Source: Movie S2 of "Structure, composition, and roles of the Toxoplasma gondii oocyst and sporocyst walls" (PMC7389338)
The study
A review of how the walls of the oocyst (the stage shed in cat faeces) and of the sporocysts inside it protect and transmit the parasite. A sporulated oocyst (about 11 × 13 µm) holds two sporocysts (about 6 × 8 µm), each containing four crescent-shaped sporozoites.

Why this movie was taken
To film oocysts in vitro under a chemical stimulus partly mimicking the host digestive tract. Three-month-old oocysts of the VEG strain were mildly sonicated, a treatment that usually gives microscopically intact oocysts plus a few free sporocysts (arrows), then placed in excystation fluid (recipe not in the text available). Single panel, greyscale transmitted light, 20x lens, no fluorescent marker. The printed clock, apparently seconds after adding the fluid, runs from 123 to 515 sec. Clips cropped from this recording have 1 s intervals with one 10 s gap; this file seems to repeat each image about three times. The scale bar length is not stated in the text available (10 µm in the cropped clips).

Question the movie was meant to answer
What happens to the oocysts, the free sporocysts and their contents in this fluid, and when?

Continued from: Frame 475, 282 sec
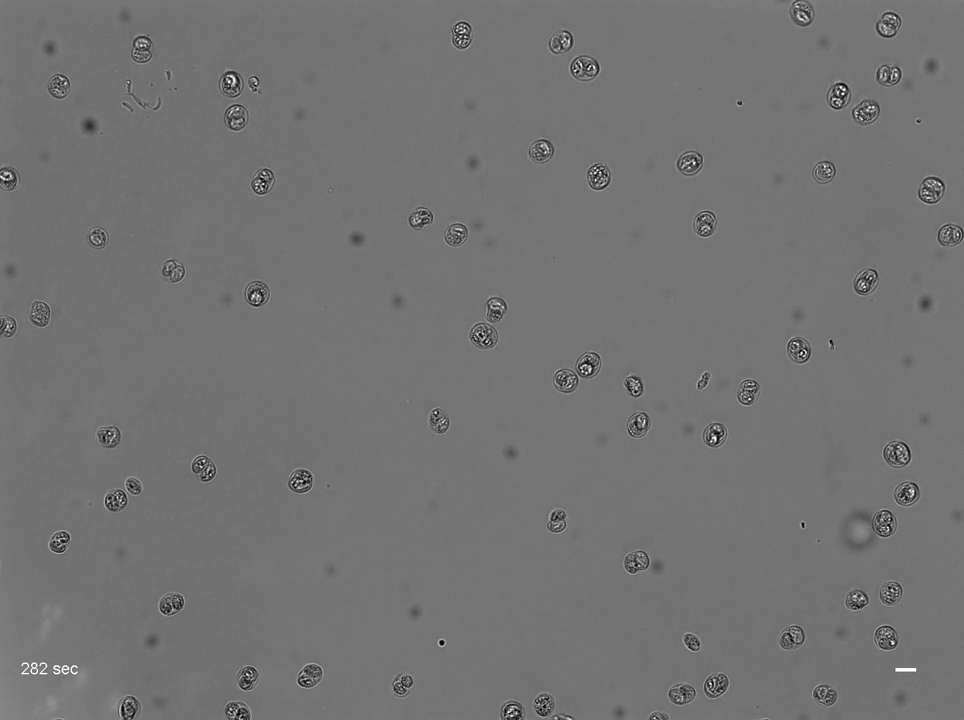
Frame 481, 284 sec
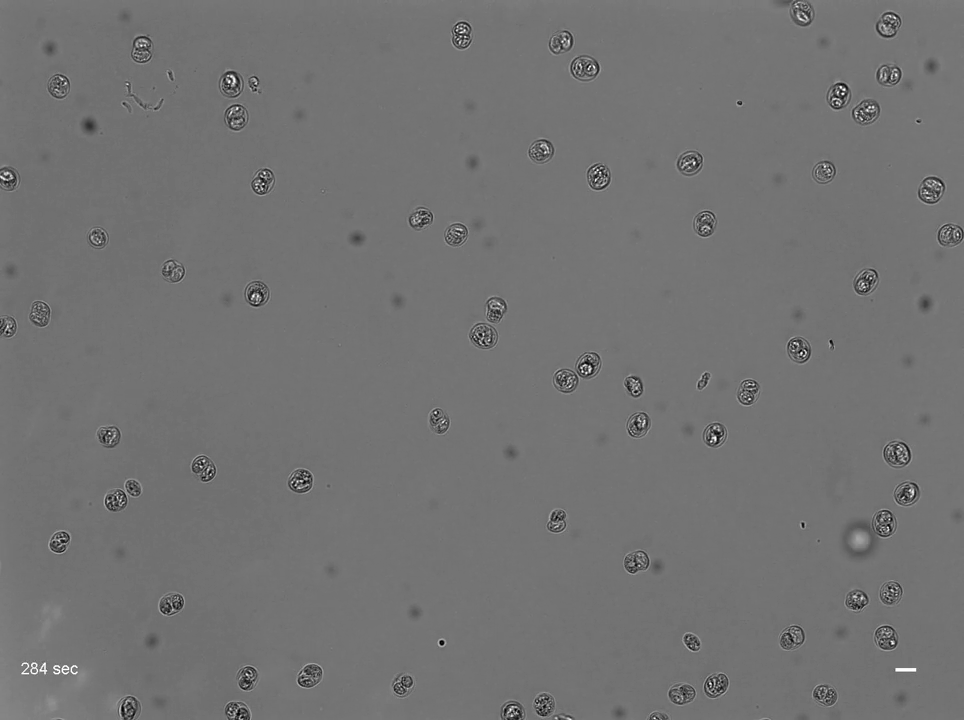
The sporozoites just released inside the large oocyst keep moving in their enclosure: over these two seconds its internal pattern changes strongly, while other oocysts stay as they were and its outer wall does not move. Continued motion so soon after the sporocyst outline was lost fits live parasites shifting in the space the sporocyst left. Its second sporocyst still seems to occupy the other side.

The freed bodies outside stay loosely clustered. The crescent at the tail of the long line swings from upright to oblique, the line itself hardly moves, and the group still spans about two oocyst widths. No body breaks away or makes progress along its own length. These small turns fit weakly motile or pivoting parasites, but passive tilting of thin pieces would look similar, so this interval does not settle whether they glide.

The middle and lower right sporocysts remain closed, more than a minute and a half after the first one opened, which again points to differences between individual walls. A strongly defocused suspended body shifts slightly beside a settled oocyst, and its centre brightens. It is probably still sinking toward focus rather than responding to the fluid.

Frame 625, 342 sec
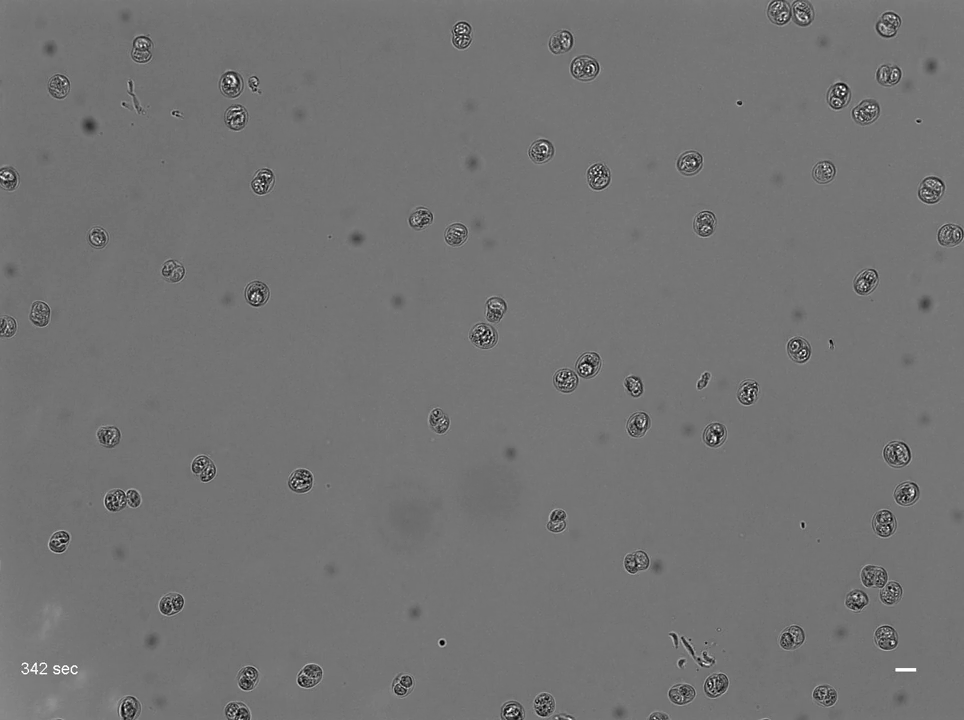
The lower right free sporocyst opens, the second exposed one to do so, about two minutes after the first. It is a closed oval at 307 sec. Granules, probably residual material packed beside the parasites, bulge from one end at 308-309 sec, and by 313 sec the wall has splayed apart. The fleshy crescents are probably the sporozoites. The long straight rods are probably sporocyst plates that have rolled up on separating, as in other work plates come apart at the sutures (PMC5027544).

Sporocysts also open inside unbroken oocysts. Across a ten-second gap in the recording, 294 to 304 sec, the large oocyst loses its second sporocyst outline. At least three more oocysts, including one beside the first opened group, replace distinct sporocysts with a shifting tangle at around the same time, one of them beginning just before the gap. Another follows at about 314-317 sec. The tangles keep rearranging while neighbouring oocysts are still, so moving sporozoites explain them better than rolling. The stimulus evidently reaches sporocysts through outer walls that do not visibly break.

In the first group, two crescents leave the long line and lie up to about 20 µm from it, roughly along the drift. The middle sporocyst swings against its oocyst, still closed. Another suspended body settles as an intact oocyst.

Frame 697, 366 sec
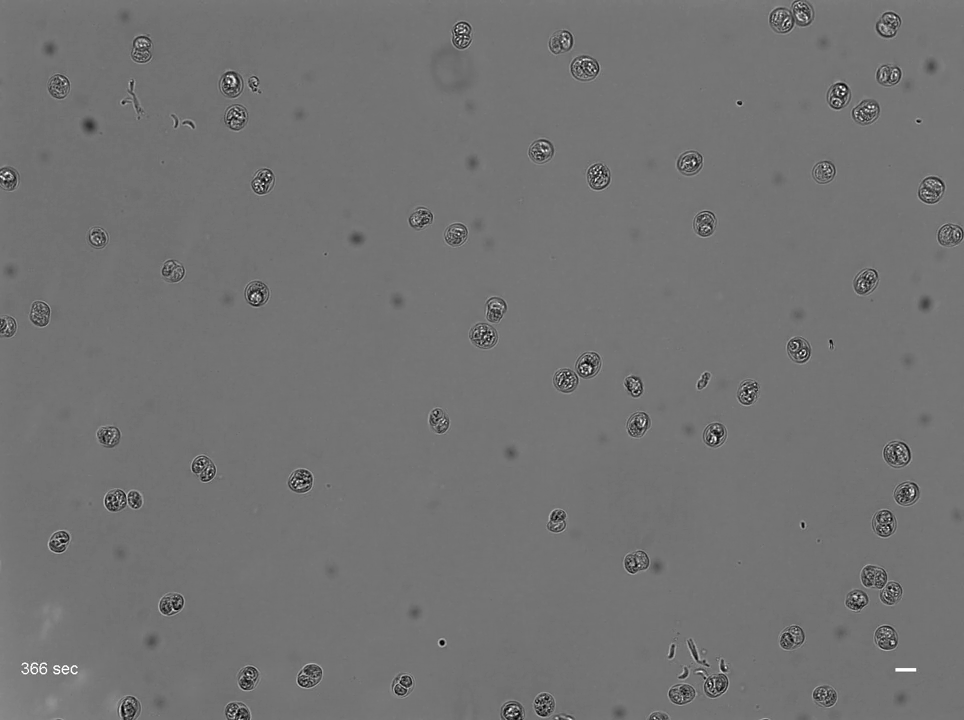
The second group's sporozoites disengage from one another, mostly between about 354 and 362 sec. By 366 sec four crescents, the number one sporocyst holds, lie separately around a straight, paired rod. The rod changes much less than they do and is probably rolled sporocyst wall. One crescent rests near the lower oocyst's edge, the outermost turns gradually upright, and the accompanying granules, probably residual material, have mostly dispersed. The sideways spread crosses the drift of suspended bodies, so simple flow explains it poorly. Flexing or pivoting sporozoites fit better.

In the first group, the small piece lying apart resolves into two crescents about a sporozoite's length apart, so it was two overlapping bodies. Their shared shift follows the drift, but their separation does not. No body shows sustained gliding.

The middle sporocyst pivots slightly but stays closed. Enclosed parasites are more active: another large oocyst loses the boundary between its two sporocysts at about 355-366 sec, and those already changed keep rearranging inside still outer walls. They are probably oocysts whose sporocysts have opened within. No oocyst wall ruptures after six minutes.

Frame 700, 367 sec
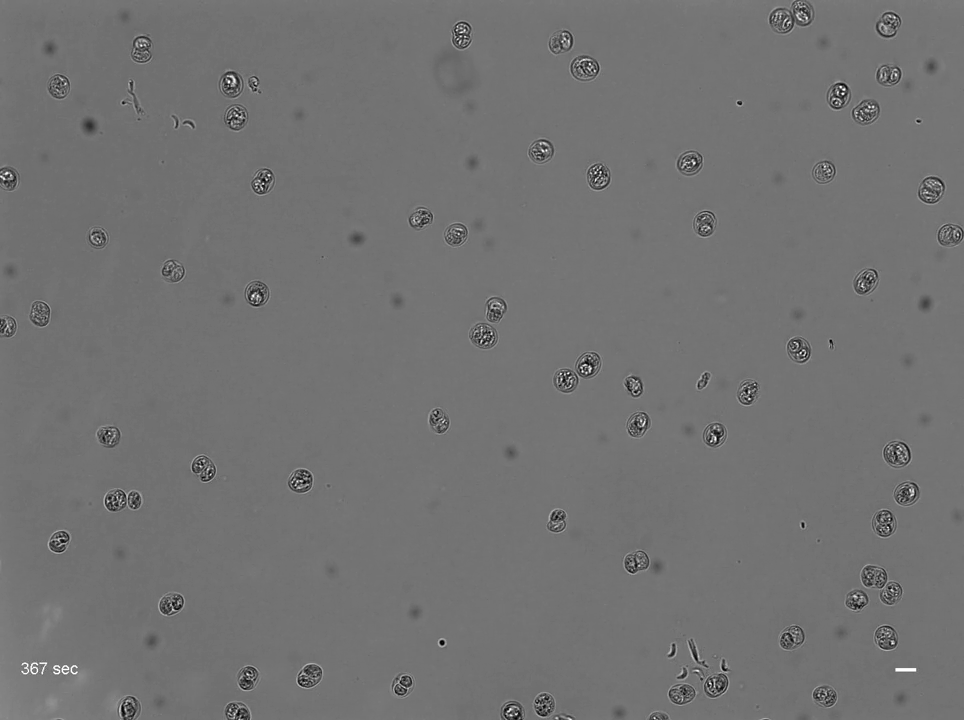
The freed bodies hold their places over this one second: the first group's two isolated crescents keep their spacing and curvature, and the second group stays splayed beside its oocysts. In other work, *Toxoplasma* tachyzoites in a gel average about 0.6 µm per second and peak near 2 µm per second (PMC3906025), so a sporozoite gliding at such peak speed could have moved by a noticeable fraction of its length. None clearly does, which suggests that any travel here is intermittent or absent, although one second is too short to rule out slow movement.

Inside some unbroken oocysts the contents do shift within the same second, including those of the large oocyst whose sporocysts opened earlier, so the enclosed sporozoites remain active. The middle sporocyst remains filled and closed. No oocyst ruptures, while a blurred suspended body and a tiny particle drift slightly the same way. Weak flow therefore continues without carrying the freed bodies along, perhaps because they rest on or stick to the surface.

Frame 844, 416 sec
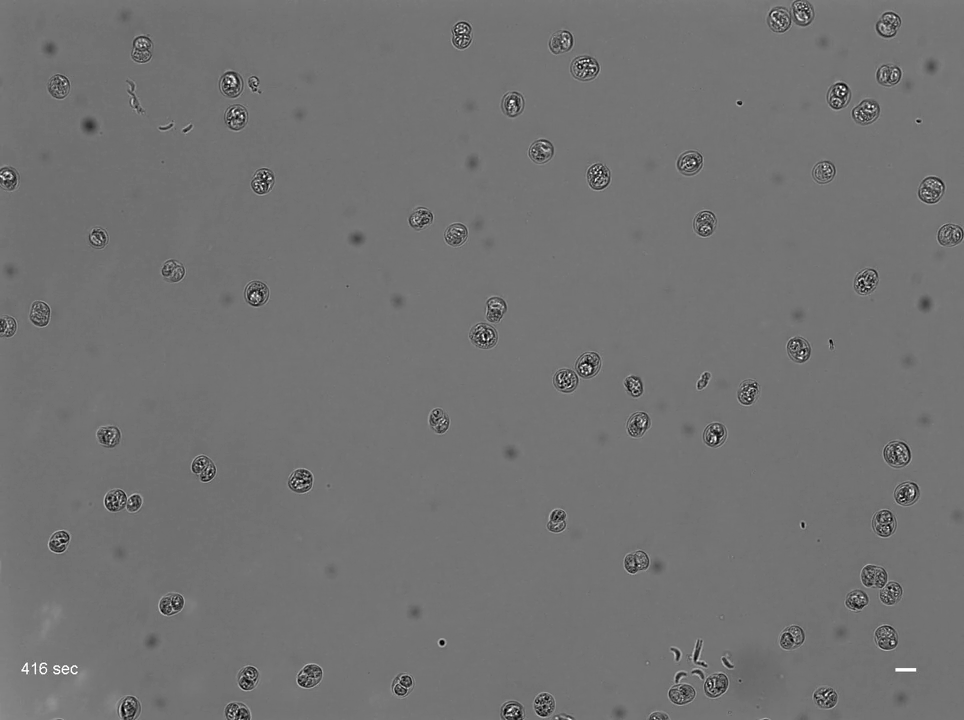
Sporocysts keep opening inside unbroken oocysts. At least two more oocysts exchange a distinct pair for a shifting tangle, one at about 370 sec and another near 400 sec. In a further one, the lower sporocyst begins to deform by about 412-416 sec. The outer walls stay in place throughout, so the wall confines sporozoites that have probably left their sporocysts.

Outside, the freed sporozoites keep pivoting but do not leave. The first group's two crescents draw close and stand steeply, and at times one is seen end-on as a dark knob with a faint tail, as if held to the surface by one end. They swing flatter by about 408 sec and end about 10 µm apart. The inner one has moved about 5 µm, partly back against the earlier drift, while the outer one ends within about 3 µm of its start. That fits weak flexing or pivoting. Sustained gliding at speeds known from other work would have carried them several lengths in 49 seconds, so the fluid opens walls without visibly triggering directed migration here.

In the second group, crescents turn around a nearly parallel pair of straight bodies, probably rolled wall. The middle sporocyst remains closed. The suspended ring settles into focus as another intact oocyst.

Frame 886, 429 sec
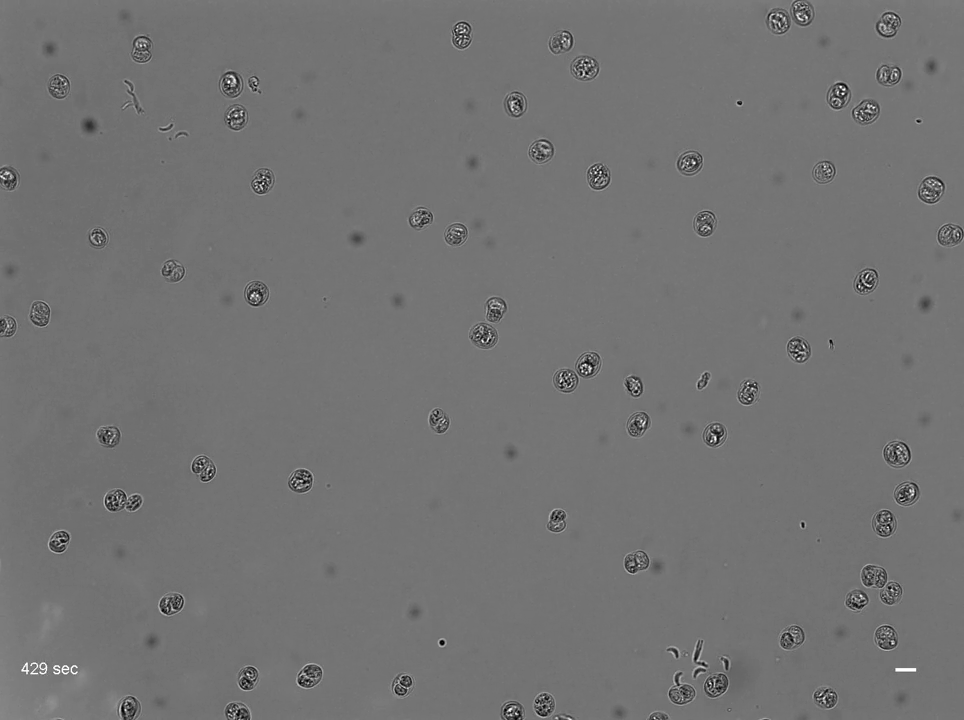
Another enclosed pair of sporocysts opens. The oocyst whose lower sporocyst was deforming loses the boundary between its two sporocysts by about 419 sec, and its interior then keeps rearranging inside a still wall, as it would with sporozoites loose inside. Several other oocysts also keep churning, while most show no change. No oocyst wall ruptures.

The freed bodies outside still bend and pivot rather than travel. In the first group, the outer crescent returns about 4 µm toward its partner and turns so that the two curve in opposite senses. A crescent lies alongside the tail of the persistent line. In the second group, two crescents swing upright around the almost unmoved parallel pair, probably rolled wall. Neighbours turning differently argue against uniform flow alone. However, the outer crescent now shifts the same way as a drifting particle, so its reversal does not prove active motility. No body keeps advancing along its length, so gliding is still unseen.

The middle sporocyst, touching its oocyst, goes from rounded to narrower and oblique by about 423-427 sec, and stays a single granular unit. Rolling explains this well; early wall yielding is possible, as the first sporocyst also changed profile before opening.

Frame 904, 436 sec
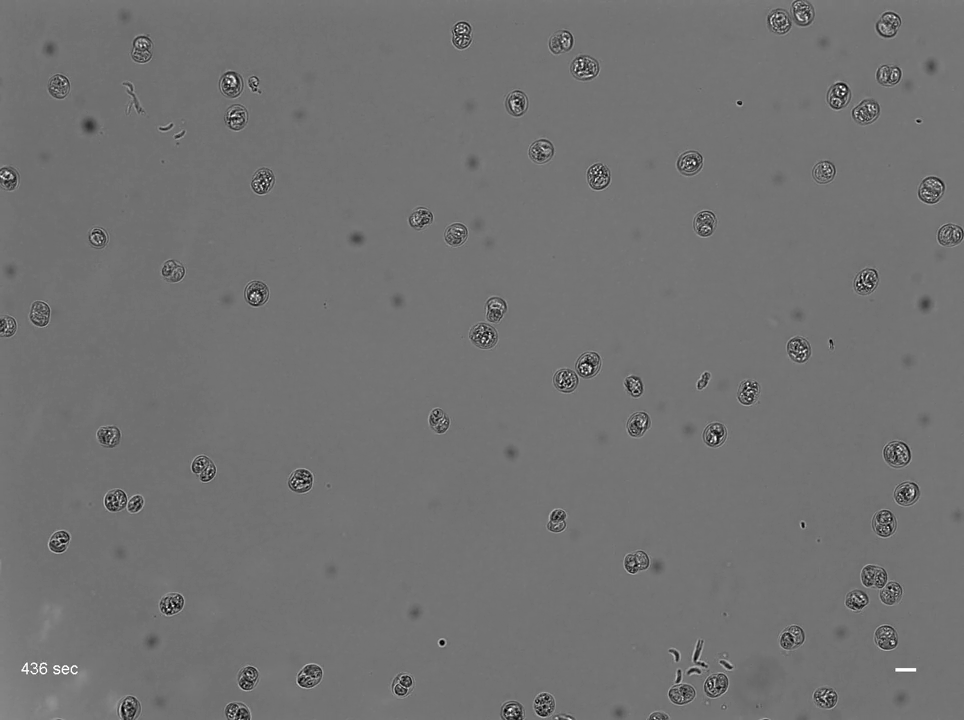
Enclosed sporozoites are still breaking out of their sporocysts: in one more oocyst the boundary between the two sporocysts dissolves at about 431-433 sec, leaving a coarse, shifting pattern inside an unbroken wall. A late-arriving oocyst near the edge of view also rearranges strongly within its wall. Individual sporozoites cannot be traced there, but one-off rocking would not keep changing the pattern.

The freed bodies outside keep turning in place. In the first group, the outer crescent swings from an arch to an oblique pose while its partner moves little, and the curved body at the far end of the nearby line takes on a more hooked shape. In the second group, the crescent nearest the right-hand oocyst tips from upright toward level, while the straight parallel pair barely shifts. Neighbours turning by such different amounts fit weak, intermittent flexing, though thin pieces rocking in the flow would look similar. No body advances along its length.

The middle sporocyst, which had turned oblique against its oocyst, now stands more upright, with a slight gap between them. It remains compact, granular and closed, so its earlier narrowing was more likely rolling than a yielding wall. No outer wall ruptures; a strongly blurred suspended body drifts past the second group without visibly carrying its pieces away.

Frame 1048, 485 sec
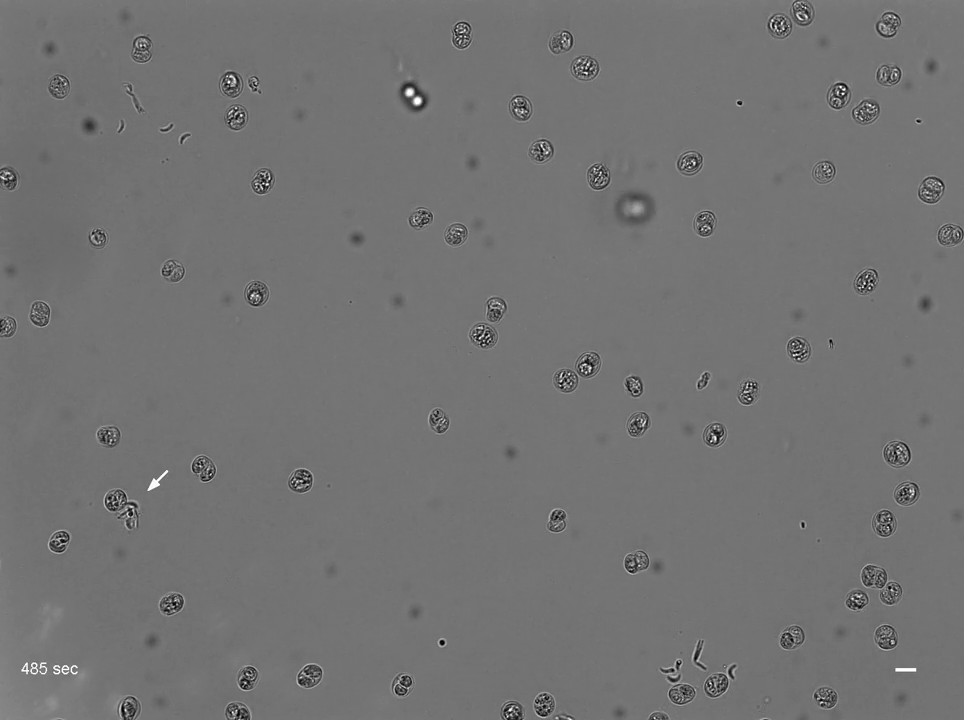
The middle arrowed sporocyst opens, the third exposed one, eight minutes into the fluid. After edging along its oocyst's side it is still a closed oval at 480 sec, narrower than a few seconds earlier, and at 481 sec it has splayed into crescents and straight rods. A wall that held for minutes fails within about a second, which again points to abrupt rupture at the sutures. The crescents are probably sporozoites and the straight rods rolled sporocyst plates. Its contents had been rearranging while it rolled, so moving sporozoites may have helped push the plates apart. It stayed compact for nearly 50 seconds after its narrowing near 427 sec, so whether its wall was yielding then is unclear. The neighbouring oocyst stays intact in the same fluid.

In the first group, a crescent leaves the tail of the persistent line by about 457 sec and ends roughly an oocyst width from its middle, fitting weak motility without proving gliding. In the second, crescents swing around the nearly fixed straight pair. Oocysts whose sporocysts opened inside keep churning, and their outer walls hold. A sinking suspended body shows two bright centres, probably paired sporocysts in an oocyst.

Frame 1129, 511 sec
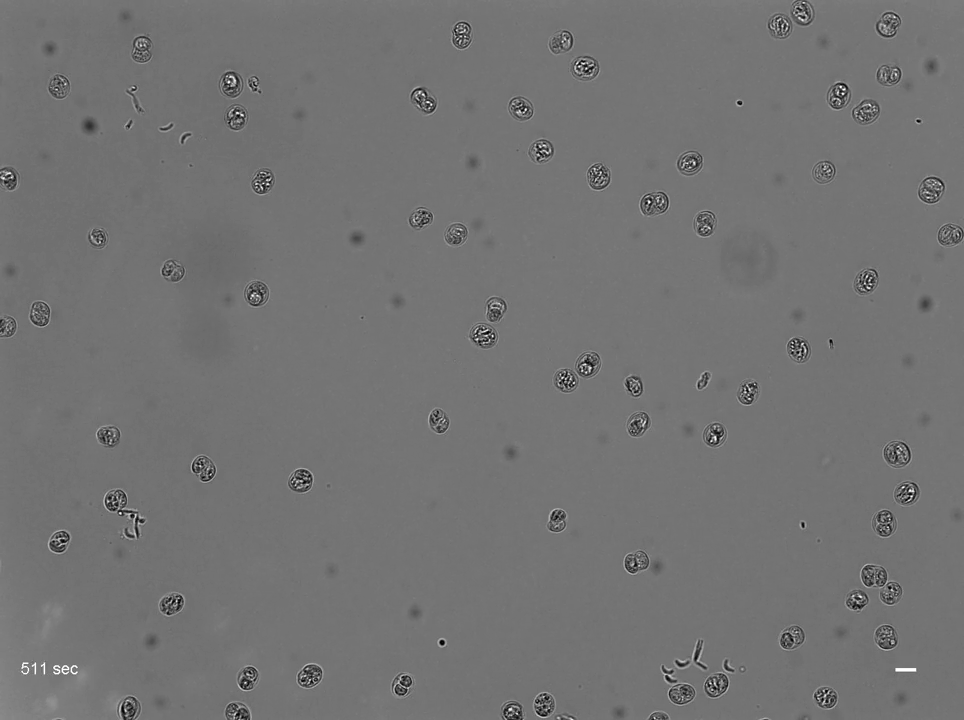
The third sporocyst's parasites are now disengaging from its wall. The overlapping mass of 485 sec becomes a radiating cluster by about 493 sec. It then sorts into straight rods joined end to end at an angle, probably rolled sporocyst plates still linked, and curved bodies lying beside them, probably sporozoites. Some of these stand end-on as dark knobs, as if held by one end. All stay within about one oocyst width, one rod touching the neighbouring oocyst's edge. As in the first two groups, opening was abrupt and separation is slow, so wall failure and departure are probably distinct steps.

In the first group, one crescent turns oblique and the one at the head of the line becomes more hooked; in the second, the outer crescent tips toward level beside its oocyst. None shows sustained gliding.

Inside another oocyst, the smooth outline of a sporocyst gives way to a shifting tangle at about 495-500 sec, and earlier ones keep churning, all within unbroken outer walls. The sinking body with two bright centres comes into focus as an intact oocyst with paired sporocysts, confirming that reading, and a second one follows by about 507 sec. A compact free sporocyst-like body elsewhere stays closed, with no internal movement.

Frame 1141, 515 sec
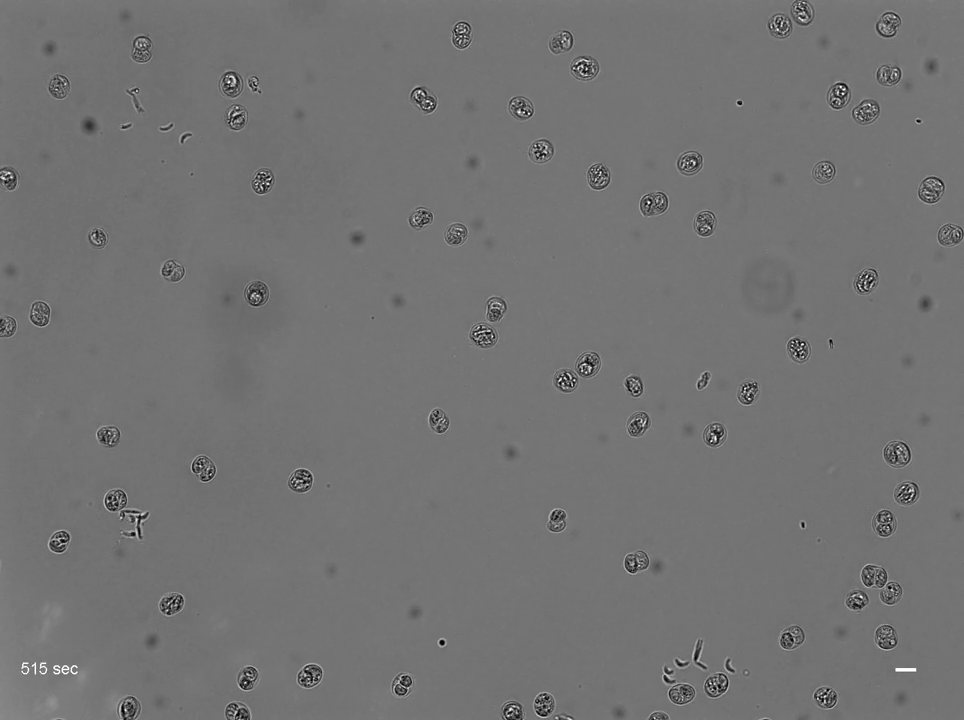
Sporozoites freed inside unbroken oocysts are still moving. In the oocyst beside the first opened group, a coarse granular pattern at 511 sec gives way stepwise to a slender, curved band by 515 sec. The large oocyst that opened internally first, and several others in which paired sporocysts have disappeared, also change strongly in these four seconds. Most other oocysts, still holding distinct pairs, do not change at all. Focus or drift would affect both kinds, and rolling of intact sporocysts would not keep erasing the paired outlines. So sporocysts have very probably opened inside: stimulatory molecules reach them through a wall that still confines the parasites, although a crack too small to see is possible. Individual sporozoites cannot be traced.

The third group's curved bodies, probably sporozoites, pivot around straight, jointed wall rods that settle into a squarer array, and all stay beside their oocyst. One short crescent in the first group pivots toward level, while the second group barely moves. Neither directed gliding nor outer-wall rupture is visible by the end, so release into the open fluid remains limited to three exposed sporocysts.

